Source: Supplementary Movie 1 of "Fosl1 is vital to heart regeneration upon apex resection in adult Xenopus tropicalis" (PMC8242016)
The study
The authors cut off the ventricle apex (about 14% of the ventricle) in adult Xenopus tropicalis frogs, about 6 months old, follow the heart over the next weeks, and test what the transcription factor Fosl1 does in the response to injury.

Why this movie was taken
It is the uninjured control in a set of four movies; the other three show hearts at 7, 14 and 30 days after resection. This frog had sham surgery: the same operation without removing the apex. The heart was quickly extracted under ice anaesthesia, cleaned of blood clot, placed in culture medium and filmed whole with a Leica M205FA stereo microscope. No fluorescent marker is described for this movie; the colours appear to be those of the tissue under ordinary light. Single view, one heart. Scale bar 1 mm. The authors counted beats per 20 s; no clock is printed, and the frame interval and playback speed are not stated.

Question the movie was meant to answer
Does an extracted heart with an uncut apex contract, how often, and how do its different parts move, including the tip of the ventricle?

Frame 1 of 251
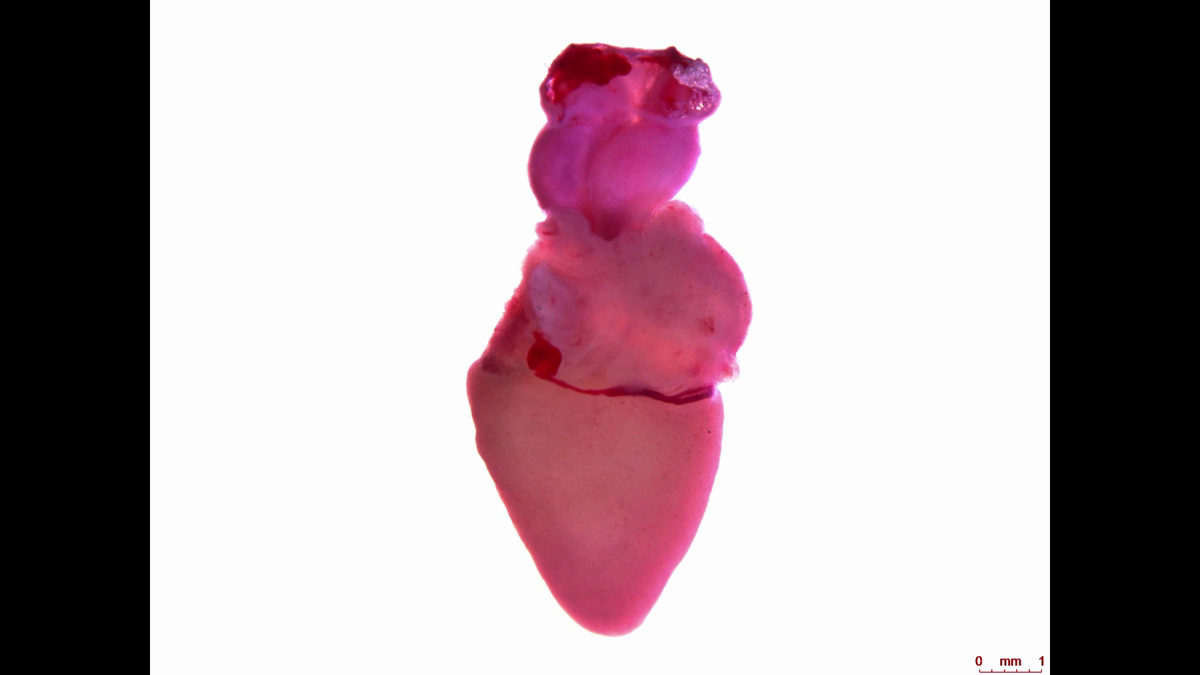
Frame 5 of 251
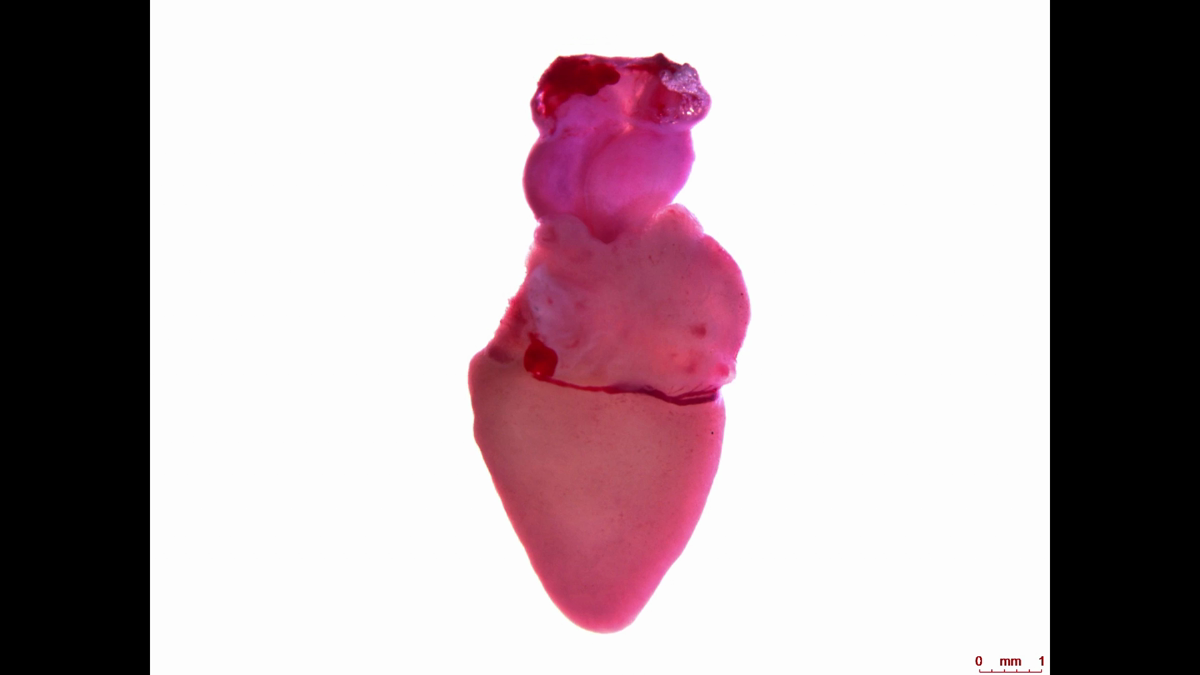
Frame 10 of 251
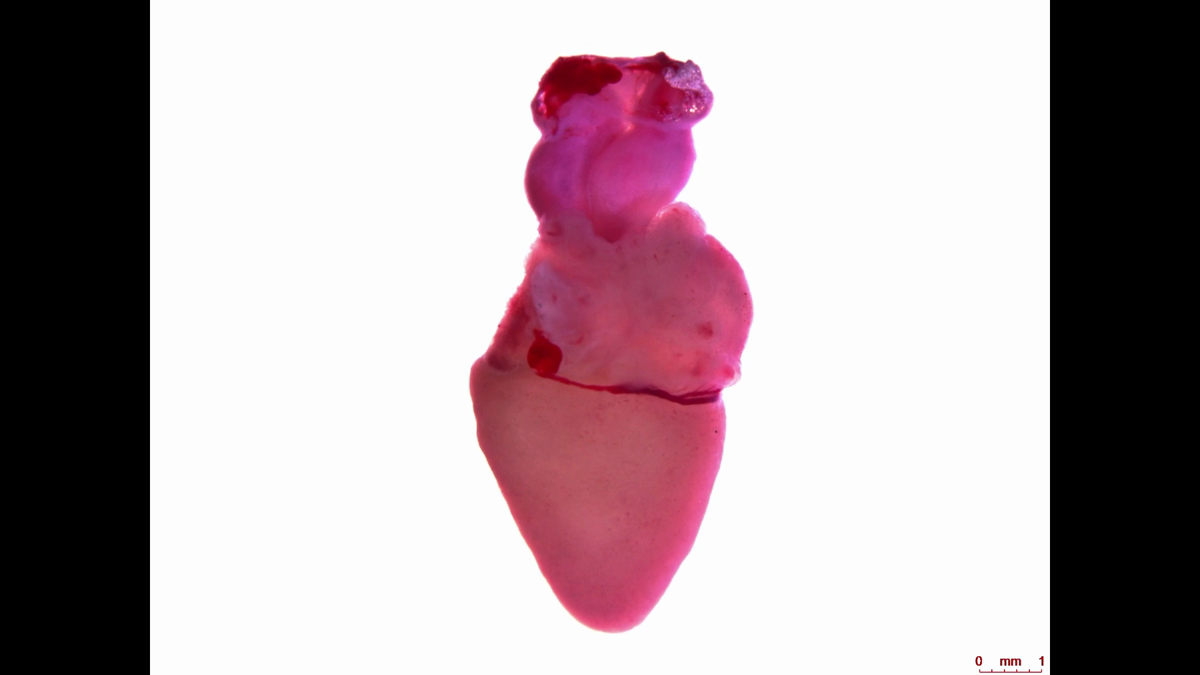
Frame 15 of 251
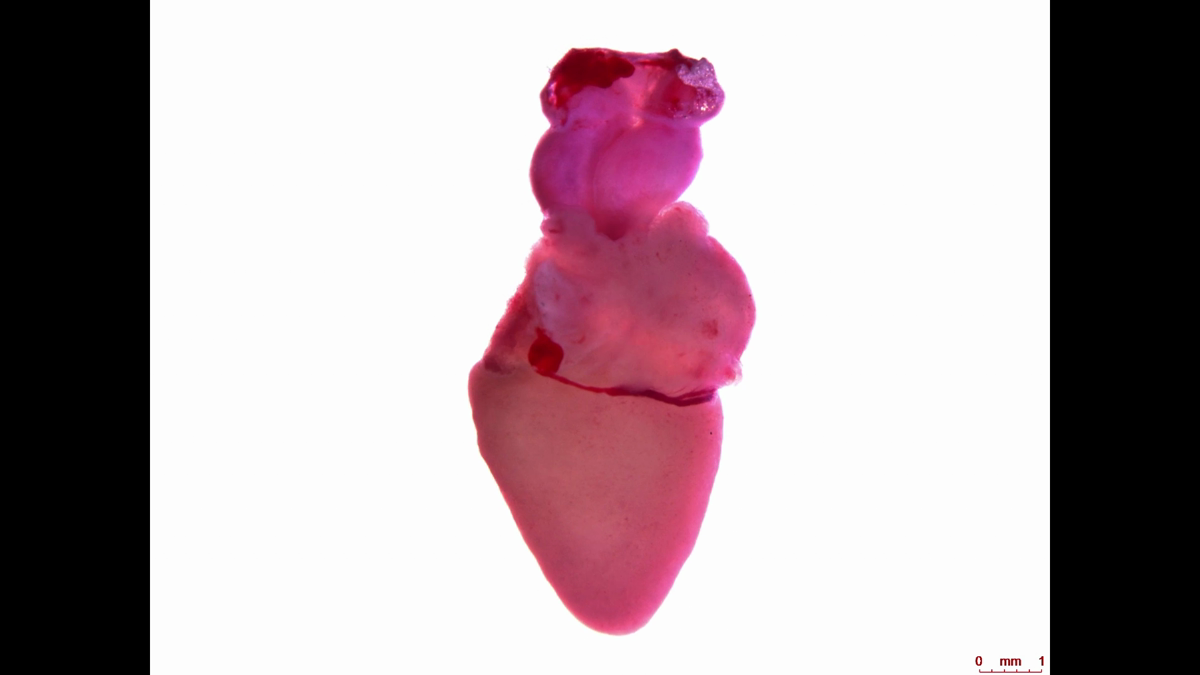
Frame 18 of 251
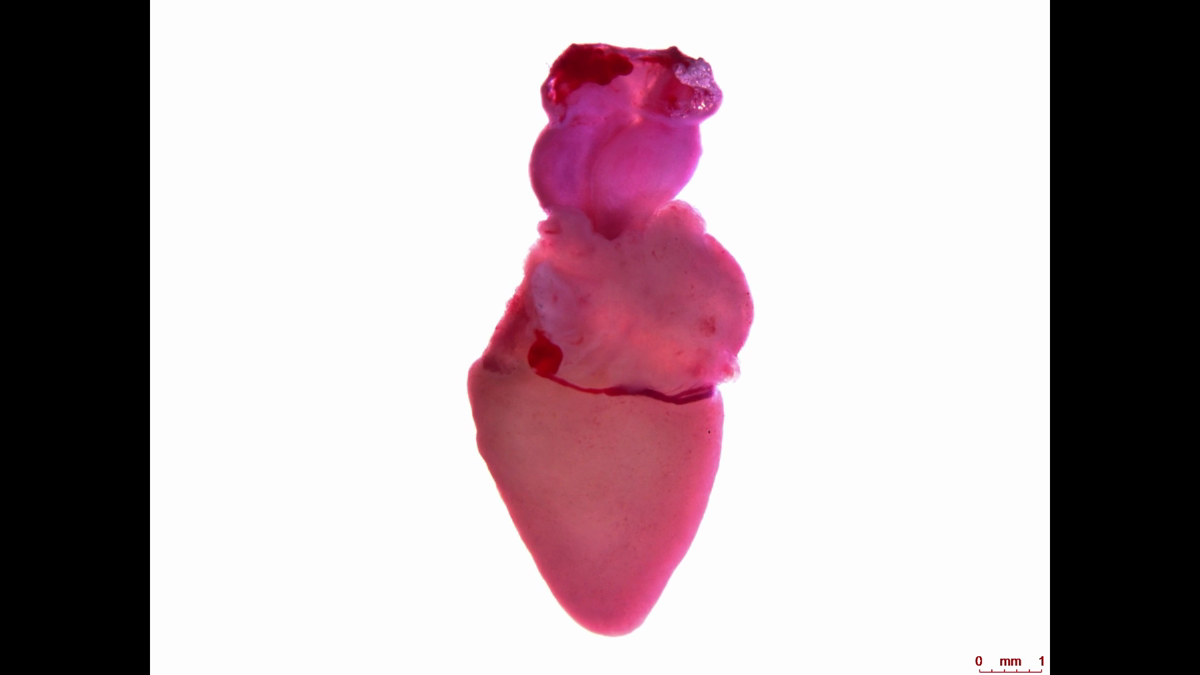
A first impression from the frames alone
An uninjured control ventricle rocks in every beat but shows no distinct squeeze. Seen: across 14 cycles the arterial end is pulled down and the broad chamber darkens. The ventricle stays about 4 mm wide, and its paler centre has no obvious beat-locked change. Only one flank shortens, by about 3%, together with a swing of the whole ventricle. Established: a frog ventricle normally follows each atrial beat with a coordinated systole. Inference: this control may have complete atrioventricular block, very weak contraction after cold and emptying, or motion mostly out of the plane. This matters because the heart is the reference for injured hearts: a 'beat' counted here may be atrial, and apex motion may be passive.

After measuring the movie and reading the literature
Control frog ventricle does squeeze, weakly, every beat
Measured frame by frame, the uninjured frog ventricle rocks but also gets slightly smaller about 0.4 of a cycle after each of 14 atrial contractions, so the film gives no sign of atrioventricular block in this control heart.

Some tests this claim needs cannot be run: there is no electrogram, no calcium or voltage map, and no second view. So electrical conduction and active force are untested. What can be tested is whether the ventricle changes shape on its own schedule, after the atria.

By eye this uninjured heart mostly rocks. The rocking is real: the apex swings 24 px sideways per beat, the broad chamber shrinks 4.5% and darkens, and the right flank shortens six times more than the left.

But the criterion the first reader set for being wrong is met. About 101 of 251 file frames are distinct, giving 7.1 images per cycle. The ventricular outline is largest when the atria are smallest, as expected for filling, and smallest 0.38 cycle later, in 14 of 14 beats. The area change is 1.8%, far above shuffled data. Both flanks shorten after the atrial contraction in 14 of 14 beats, and the pale centre brightens in 14 of 14. Width falls at every threshold and in both channels tested. Surface texture compresses on the right and upper ventricle with the same timing. Ventricle and atria share one period.

Several measures went the other way. Left-half texture and the whole inner texture are smallest near phase 0.93, not in systole. Width near the tip is smallest late, and tip caps do not shrink in systole. Roll out of the plane therefore very probably contributes. I claim a squeeze only for the mid/basal and right ventricle of this one heart; whether the apex contracts or rides passively stays open.

The simplest reading is ordinary 1:1 coupling with a weak, lopsided systole in an emptied heart (about 85%). The 14 and 30 dpr movies show the same order, 2 of 3 others. The 7 dpr movie does not: a large ventricular event follows only 6 of 12 upper events, strictly alternating (also 25, 32). That may be 2:1 block or alternans. It is one heart, the cause is untested, and no link to injury is claimed, but it shows that the measurement can find uneven coupling and does not find it in the control.

The paper judges systole by visual inspection and plots beats per 20 s. Ventricular emptying in control X. tropicalis is already measured by echocardiography, and atria-before-ventricle order is established in ectotherms.

Verdict: rocking and asymmetry confirmed; no squeeze, and atrioventricular block in the control, not supported. The caution about beat counts survives only as a lead at 7 dpr.

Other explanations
1) Complete atrioventricular block with a passive ventricle: about 4%. For: strong rocking, small strain. Against: a delayed decrease in outline area and both flanks in 14 of 14 beats, phase-locked to the atria. In the 7 dpr movie, beats without the large ventricular event lack such a decrease (6 of 12).
2) Out-of-plane roll or tilt as sole cause: about 10%; a contributor very probably. For: 24 px swing, left/right texture mismatch, late near-tip width, little residue in the distal outline. Against: outline area, both flanks, width, right-side texture and brightness change together at a phase distinct from the atrial pull, and two other hearts show the same order. Not testable further with one view.
3) Very weak contraction: part of the best explanation (projected changes 2-4%).
4) Duplicated frames, threshold or segmentation artefact: about 1%.

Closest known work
Nearest: PMC9926761 (opened, passages): echocardiography of X. tropicalis with end-diastolic and end-systolic outlines and ejection fraction in non-resected controls, heart rate 46-62 per min. Same: species and ventricular emptying in uninjured animals. Differs: in vivo, filled hearts.
PMC3439475 (opened, passages): slow-conducting atrioventricular canal muscle in adult Xenopus laevis and other ectotherms; sequential chamber contraction with delay called well established in lizards. Differs: electrical and genetic evidence.
PMC5727962 (opened, passages): same resection model, beating called normal, not measured in the passages read.
PMC8242016: source paper (opened).
Left as new for the control heart: nothing beyond numbers for one film.

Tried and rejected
Dense optical flow: 73 images only, unstable in low texture and at edges; not used. Its strains disagreed with the later measures (for example whole-ventricle area highest at 0.59). Speck tracking: 18 ventricular patches, many sliding along the outline; only groove anchors reused. Widths at 0.15, 0.3 and 0.85 of the axis: corrupted by axis wobble; replaced by minimum width. Rigid alignment of the distal outline: one image per phase, not quantified. Absolute timing: no clock.

